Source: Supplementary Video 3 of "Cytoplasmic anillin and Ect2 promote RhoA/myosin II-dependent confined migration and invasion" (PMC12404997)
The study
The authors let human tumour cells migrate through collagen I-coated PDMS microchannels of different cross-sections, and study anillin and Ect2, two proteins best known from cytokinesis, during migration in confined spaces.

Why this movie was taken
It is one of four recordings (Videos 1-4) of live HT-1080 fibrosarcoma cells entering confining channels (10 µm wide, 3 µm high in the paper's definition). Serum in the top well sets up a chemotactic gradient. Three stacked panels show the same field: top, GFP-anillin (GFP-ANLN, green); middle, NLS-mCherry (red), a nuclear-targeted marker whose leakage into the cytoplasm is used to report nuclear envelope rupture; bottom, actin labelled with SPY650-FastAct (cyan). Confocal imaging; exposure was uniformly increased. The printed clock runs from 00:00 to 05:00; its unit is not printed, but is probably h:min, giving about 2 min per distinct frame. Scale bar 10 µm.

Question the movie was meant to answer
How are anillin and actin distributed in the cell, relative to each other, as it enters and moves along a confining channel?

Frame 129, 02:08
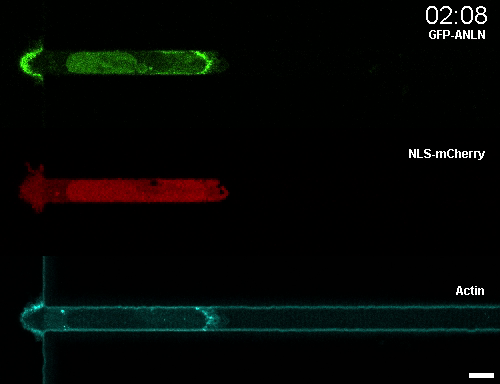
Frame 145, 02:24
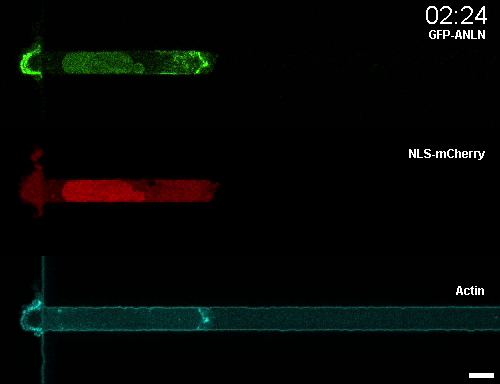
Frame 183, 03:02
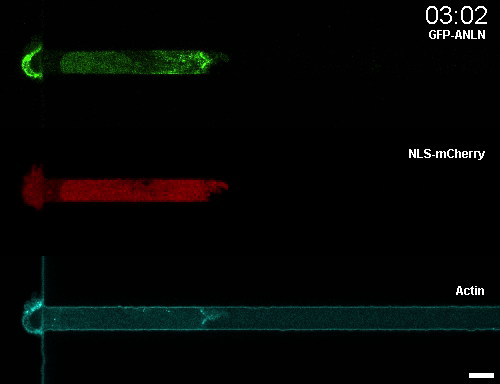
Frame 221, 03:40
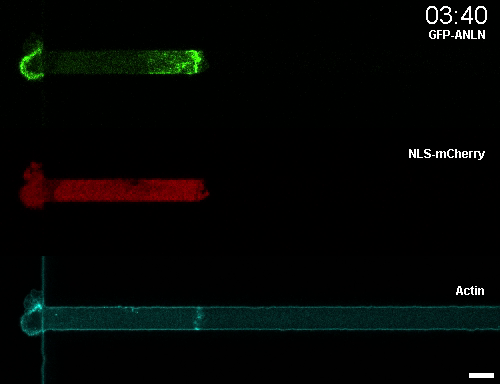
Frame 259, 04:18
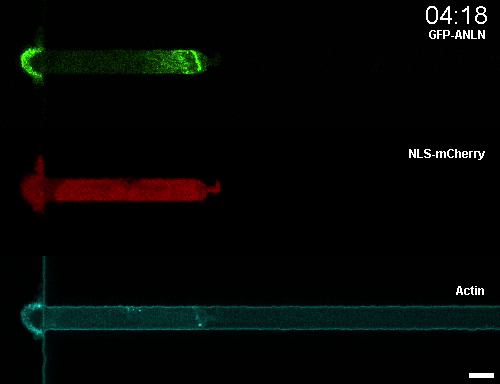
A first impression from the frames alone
Anillin released at the nucleus's leading end appears to load only the forward cortex. During the long leak from 03:02 the nucleus loses anillin while patches and fibrils thicken ahead of it. The rear crescent, beyond the intact trailing end of the nucleus, changes little. If the nucleus fills the channel and ruptures at its leading end, the leak would deliver anillin (and perhaps Ect2, not imaged here) preferentially to the front. That suggests a feedback loop: squeezing ruptures the leading end, released scaffold strengthens contractility ahead, and the front becomes a brake. The first forward cup predates the long leak but not the first rupture at about 00:22-00:24, so earlier release could have contributed.

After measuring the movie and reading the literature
In one cell, leaking anillin reaches front first
In one squeezed cancer cell, four leaks of the nucleus sent a marker protein mostly forward, and in the one long leak measured the scaffold anillin built up at the front while the rear barely changed for about 40 minutes, but other cells did not clearly show this bias.

What is missing comes first: nobody here marked the hole in the nuclear envelope, followed only the released anillin, or ruptured a chosen end of the nucleus. The cause of any bias is therefore inferred, and the suggested front 'brake' is untested.

The observation itself holds in this one cell. During the single long leak, displayed nuclear anillin fell by about half (64.5 to 33.9) over some 40 minutes. Signal ahead of the nucleus rose 28%, while the rear crescent rose 3%, within its scatter. Clipping does not explain the flat rear. But the rear gained about 24% by the last half hour, so 'only the front' is too strong.

A nuclear-targeted red protein gives a check that should not depend on cortex binding. At four of four later ruptures it rose more in front than behind. Using the rear bulb, outside the channel, two of four differences exceed normal frame-to-frame variation; using the cytoplasm inside the channel behind the nucleus, four of four do. A fifth apparent event was an imaging dip and was excluded. A nuclear bulge faces forward and emptied of anillin first, but the rest of the nucleus showed no clean gradient. The simplest account is a nucleus that leaks near its forward bulge and slows passage to the rear, with capture by forward actomyosin adding to it.

The other movies do not establish a rule. In Video 4, front steps were larger in four of six ruptures but none beyond noise; anillin rose at both poles. In Video 6, none of ten steps exceeded a very noisy baseline, and anillin rose strongly at both poles. Video 1 has one possible mirror event, with a rearward bulge and rear-only gain, but no rupture marker, no clear nuclear loss and a retracting rear. Videos 5 and 11 could not be partitioned cleanly. The paper's own 25-cell plot shows rear anillin at or above front in these channels (Extended Data Fig. 2g).

The paper already reports leak-driven enrichment at both edges, plots front anillin rising as nuclear anillin falls (Extended Data Fig. 2z), and draws a forward nuclear bleb and feedback (Extended Data Fig. 6). In what I read, it does not compare front with rear by rupture side. What remains new is a small front-rear comparison in one cell. I put the leaky-plug account at 0.6 for this cell and 0.25 as a general link between rupture side and pole.

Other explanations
1. Capture difference: anillin reaches both ends, the front has more free actomyosin sites. FOR: front anillin sits on an existing actin cup; NLS reaches the rear too. AGAINST: rear later gains about 24%, so it is not full; NLS shares the bias (4 of 4). 0.2 as main cause.
2. Relocation of old cytoplasmic anillin, independent of the leak. FOR: the paper reports ACEs without rupture; front patches existed before. AGAINST: front sum flat near 115k in 02:20-02:58, then rises as the nucleus falls. 0.1.
3. Optical: section thickness of the rear bulb, clipping, focus. FOR: bulb thickness unknown and one of five detected events was a pure imaging dip. AGAINST: rear median and clipped fraction steady; the bias is stronger, 4 of 4, using cytoplasm inside the channel, although that zone is dim and may be partly filled by organelles. 0.1.
Video 1 mirror: rear cytoplasm 27 to 50, rear sum 66k to 102k, front 40k to 36k, but nuclear GFP did not fall (141 to 173, noisy), there is no NLS channel, and the rear was retracting into the channel. It is a lead, not a test passed.

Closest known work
PMC12404997 (source, opened): same cells, leak-driven anillin enrichment, front rise, feedback model; treats both poles as fed. PMC10802709 (its preprint, opened by passages): same, states positive feedback. Left as new: only a front-versus-rear comparison by rupture, 4 NLS events and 1 anillin leak in one cell. Not opened, abstracts only: PMC6863396 (caveolae and Ect2 activate RhoA at the rear), PMC12583611 (nuclear actin after rupture), PMC5896979 (automated rupture detection). From memory, untested: leading-end rupture in constrictions (Denais 2016; not in the open collection), the nuclear piston (Petrie 2014) and source reference 17 on nuclear influx and blebbing. If memory is right, they predict this result.

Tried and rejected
Went against the reading: intranuclear gradient not monotonic; bulb-based NLS steps beyond noise in only 2 of 4; Video 4 0 of 6 beyond noise, and earlier steps at frames 95-103 favoured the rear while the nucleus was entering (rear windows near the mouth, discarded); Video 4 smaller steps at 135-217 mixed in sign; Video 6 0 of 10 beyond noise, GFP front 1730 to 3209 and rear 372 to 2002 between frames 145 and 241; Extended Data Fig. 2g rear at or above front. Automatic Video 6 tracking failed; hand-interpolated windows still noisy, so Video 6 neither supports nor refutes the NLS bias. Clipping as the cause of the flat rear: not supported. Searches found no front-rear partition paper; titles and abstracts only.

